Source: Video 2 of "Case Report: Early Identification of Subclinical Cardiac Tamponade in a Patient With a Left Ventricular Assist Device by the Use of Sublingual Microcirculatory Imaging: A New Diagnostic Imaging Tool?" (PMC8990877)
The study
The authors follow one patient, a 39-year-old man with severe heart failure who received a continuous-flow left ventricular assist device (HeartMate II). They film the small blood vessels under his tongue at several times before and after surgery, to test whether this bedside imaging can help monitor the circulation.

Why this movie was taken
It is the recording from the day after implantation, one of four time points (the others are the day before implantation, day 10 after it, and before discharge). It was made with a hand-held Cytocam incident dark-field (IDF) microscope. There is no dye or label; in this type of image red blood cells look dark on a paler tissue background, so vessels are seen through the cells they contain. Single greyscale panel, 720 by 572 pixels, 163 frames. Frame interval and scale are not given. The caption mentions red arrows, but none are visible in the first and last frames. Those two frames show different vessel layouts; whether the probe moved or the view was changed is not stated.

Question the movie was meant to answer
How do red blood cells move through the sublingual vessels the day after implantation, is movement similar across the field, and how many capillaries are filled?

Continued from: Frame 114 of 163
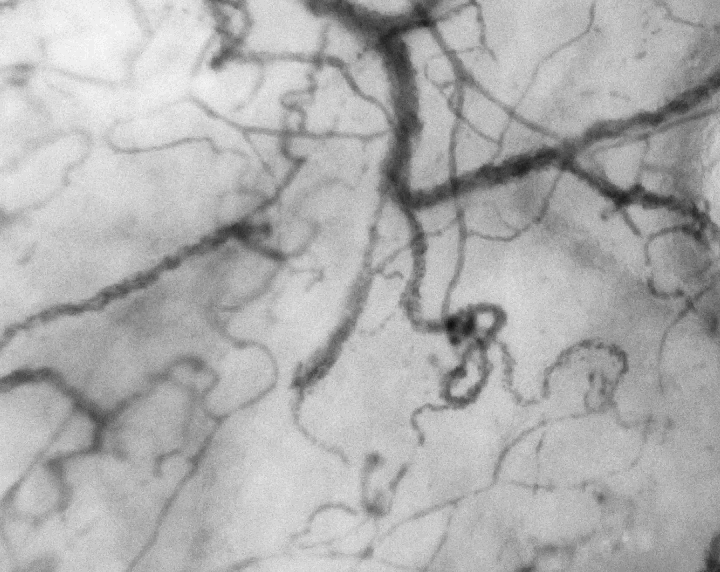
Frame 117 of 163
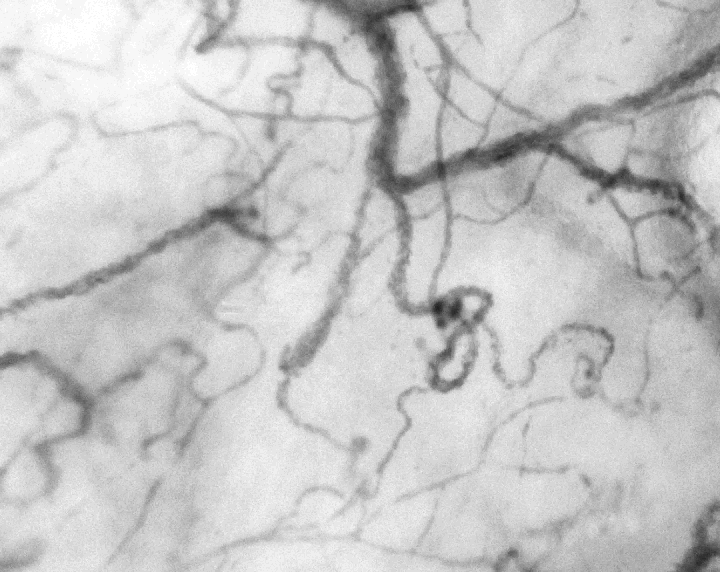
Red cells now point to flow into the coiled vessel, not away from it. In the thin capillary below its lower loop, the gap that lay partway out shifts close to the coil in one frame, narrows against the coil in the next, and is gone by the end, with a dense train following behind it. Three successive positions make unrelated gaps less likely, and the gap slows as it nears the coil. The coil is therefore probably a collecting venule here, though identity between frames is still inferred.

The fine continuation from the vessel tip beside the trunk also carries a dense plug midway, then dark cells farther out, and ends darker near the tip; these steps do not agree on a direction.

On the dense tributary's side, a blunt capillary fills through its fork within one frame and stays filled, so it too was open. The upper cross-capillary again gaps briefly near the trunk, while the long capillary beside the lower venule network breaks only in the last frame. Filling remains out of step between paths.

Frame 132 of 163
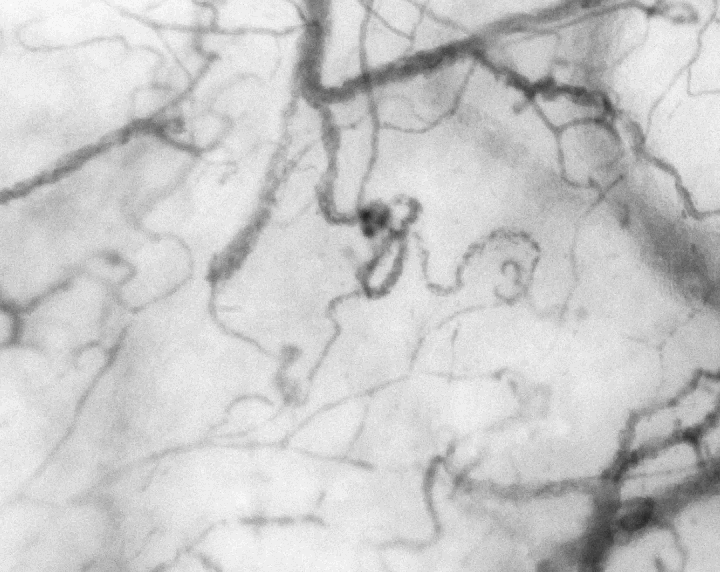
Red cells keep shifting between neighbouring paths, and the beaded path at the coil now shows its direction. Its far arch loosens first; over the next three frames the cell-poor stretch moves back along the arch and ends beside the coil, while the arch refills behind it. A second, smaller lapse later starts to move the same way. Blood in this path probably runs toward the coil, like the thin capillary below it, where another gap also closes in on the coil early in the interval. The coil thus seems to collect from both.

In the sparse tissue beyond, a capillary first seen as a detached short segment becomes joined to the neighbouring branch midway, while the curved branch rising from the same junction fades and breaks. Cells are probably being redistributed at that fork, although slight defocus may deepen the fading. The inner curl at the end of the arch changes outline repeatedly.

The broad vessel beside the trunk also thins near its upper end, then refills, and the forked capillaries beside the dense tributary gap for single frames, so no path is spared. The dense, ladder-like network entering at the edge, probably venular, comes from tissue drift, not recruitment, so visible density depends strongly on which region is sampled.

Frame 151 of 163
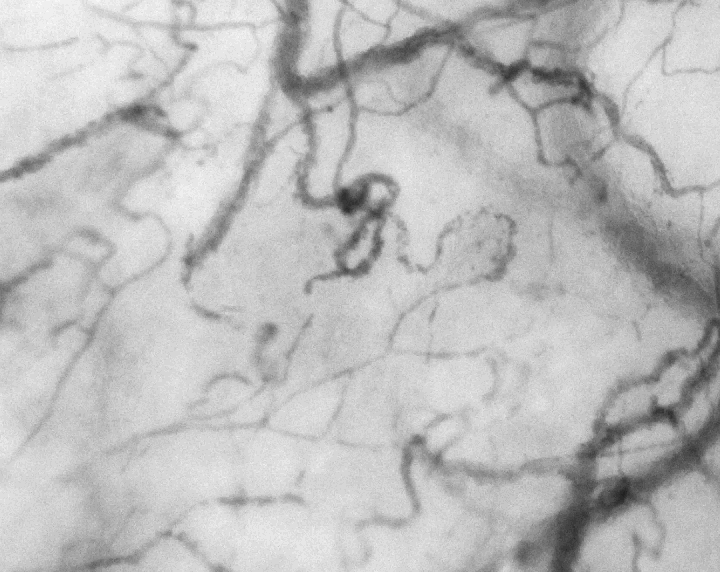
Red cells enter the inner curl beyond the coiled vessel as a dense clump, the clearest single delivery in this recording. A dense train appears in the short path beside the curl's base, reaches the base, packs into a dark ball there, then swings round the inner curl over two frames. As it passes, the outer limb and then the far arch empty, and the gap moves on toward the coil before cells refill behind it. Cells and plasma are thus unequally shared at the curl's base, and the arch receives what the curl does not. Later the curl scatters into dots while its outer limb darkens.

Below the coil, gaps in the thin capillary repeatedly close in on the coil, and in the last frame another lies just beyond a dense hooked plug. The curved branch, fading at the last note, ends as a thin, nearly continuous column, so it was open but short of cells. The continuation from the vessel tip beside the trunk also detaches in the last frame, and the upright capillary beyond the beaded arch largely empties, reappears faintly and fades again. The ladder-like venular network stays packed.

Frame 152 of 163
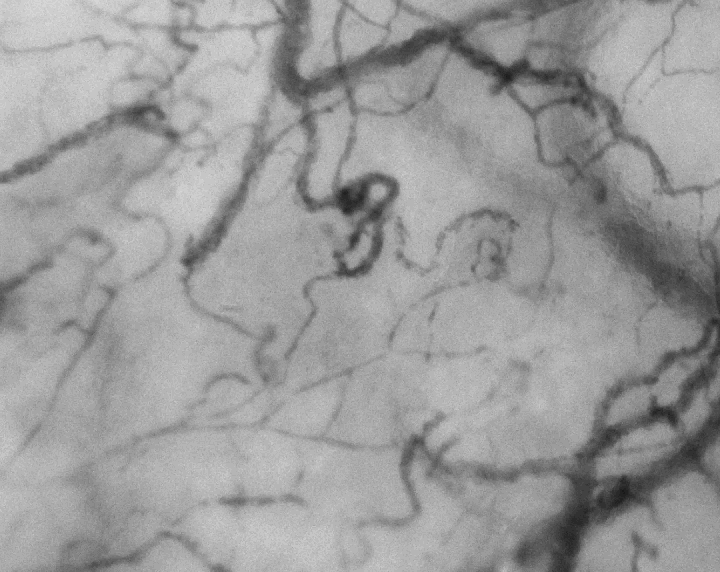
Red cells are reshuffled between the fine capillaries within a single frame, filling some as others empty. Below the coiled vessel, the gap beyond the dense hooked plug has closed and only a faint thinning remains next to the coil, where the plug stood. The gap has most likely moved on toward the coil with a fresh column behind it, which again fits blood draining into it. The continuation from the vessel tip beside the trunk has also rejoined and reaches the sparse tissue, and the upright capillary beyond the beaded arch has regained a thin column.

The curved branch goes the other way, becoming faint and broken as the curl's dense outer limb thins and cells outline an inner loop instead. Both probably share a passing shortage of cells, but where the cells went cannot be seen. Within the ladder-like network a thin upright link shows no cells, while its broad channels stay packed. The whole image is darker, which may exaggerate the gains but would not explain simultaneous losses.

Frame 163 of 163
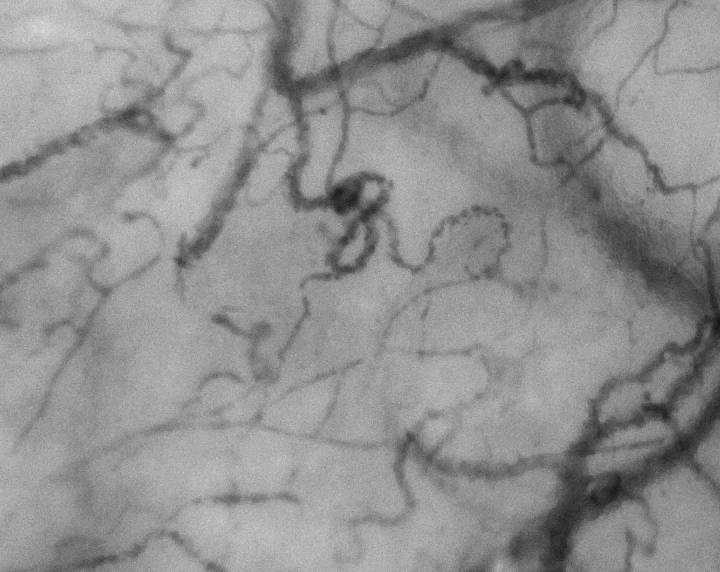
Red cells are again shared out unevenly among the fine capillaries as the recording ends. The continuation from the vessel tip beside the trunk alternates within single frames between a column that is densest near the tip and a dense plug far out with a long plasma gap between; it is last seen as a fading stub and a distant plug. Cells are moving through it, but steps this large between frames fit either direction.

Below the coil, another gap forms and closes in on the coil, as before. The curved branch meanwhile refills into a continuous column by the end. The path between the coil and the beaded arch closes its gaps, and the arch becomes an evenly spaced row of dots, probably single-file cells. The inner curl loses its visible cells, perhaps because more now pass by the outer limb. The ladder-like venules stay packed.

Overall, this bed holds moving blood, but capillary supply is intermittent and unsynchronised, and most emptied paths refill. One drifting field cannot give absolute speed, a capillary count or the pump's effect.

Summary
Under the tongue, arterioles feed capillaries and venules collect their blood. Only red cells are visible, so an apparently empty capillary may carry plasma. From frame 1, broad, probably venular trunks held dense columns while fine vessels were unevenly filled. By frames 14–23, capillaries beside the large trunk broke into cell trains and refilled, with gaps stepping toward the trunk side: open paths with intermittent supply. In the neighbouring mesh, gaps repeatedly ran along the lower cross-capillary to the fork and back along the upper one (frames 37–41, 67–71). From frame 82 the far side of the trunk behaved similarly, with shared lapses at frames 80 and 98 but a single-branch lapse at 103; its oblique capillary probably flows away from the loop's branch. Later, gaps moved into the coil from both the thin capillary below it (114–117, 150–152) and the beaded arch (121–124), so the coil probably collects blood. A dense clump entering the inner curl (141–146) starved the arch beside it. Unequal splitting at branch points, well known from microchannel networks [PMC6941945], probably explains most gaps. There was no visible overall trend, but only about one-twentieth of the first field remains in the last frame, and focus softens late.

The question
The movie answers partly. Red cells move in intermittent trains through many capillaries, while the large vessels mostly stay packed (frames 14, 23, 40, 117). Movement is not similar across the field: neighbours fill out of step (51, 89, 103, 163), although some lapse together (80, 98), and in the few paths where gaps can be followed they advance per frame by distances differing about twofold (shortest in the rounded loop, longer below the coil and in the arch). Absolute speed is unknown, flow within the dense vessels cannot be resolved, and faster flow would escape this tracking. Many capillaries contain cells at some point, and most followed paths that emptied later refilled, so single frames understate perfusion. No reliable count of filled capillaries is possible, because drift and focus change the sample and plasma-only vessels are invisible. Frame to frame, the red-cell pattern changes more here than in the recordings from the day before and day 10, and less than before discharge. That would suggest intermediate flow, but only if frame intervals and focus are comparable, which is not stated, so the pump's effect is not shown.

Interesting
First, the upper cross-capillary repeatedly gapped near the same corner (frames 40, 49, 70, 101). These gaps mostly moved on, away from the trunk, and tended to follow gaps at the far end of the lower cross-capillary by three frames. The corner is then a point on a route, not a plasma inlet, and two capillaries side by side carry blood in opposite directions. Confidence is moderate. Faster, stabilised imaging with space-time plots would test it.

Second, the coil receives blood from two fine paths, and gaps slow as they approach it. That fits a widening collecting venule. Confidence is moderate to high for the thin capillary, where six gap sequences agree, and moderate for the arch. The continuation at the broad vessel's tip stays unresolved, because its plugs jump too far between frames. Tracing these vessels to their parents would settle it.

Third, the arch beyond the coil ended as evenly spaced dots (163), having been grainy or beaded earlier (114–132). This may be single-file cells spaced by upstream splitting at the curl's base, or small aggregates. Confidence is moderate for beading, low for its origin. Measured spacing, haematocrit and aggregation tests, and repeat recordings could distinguish these.

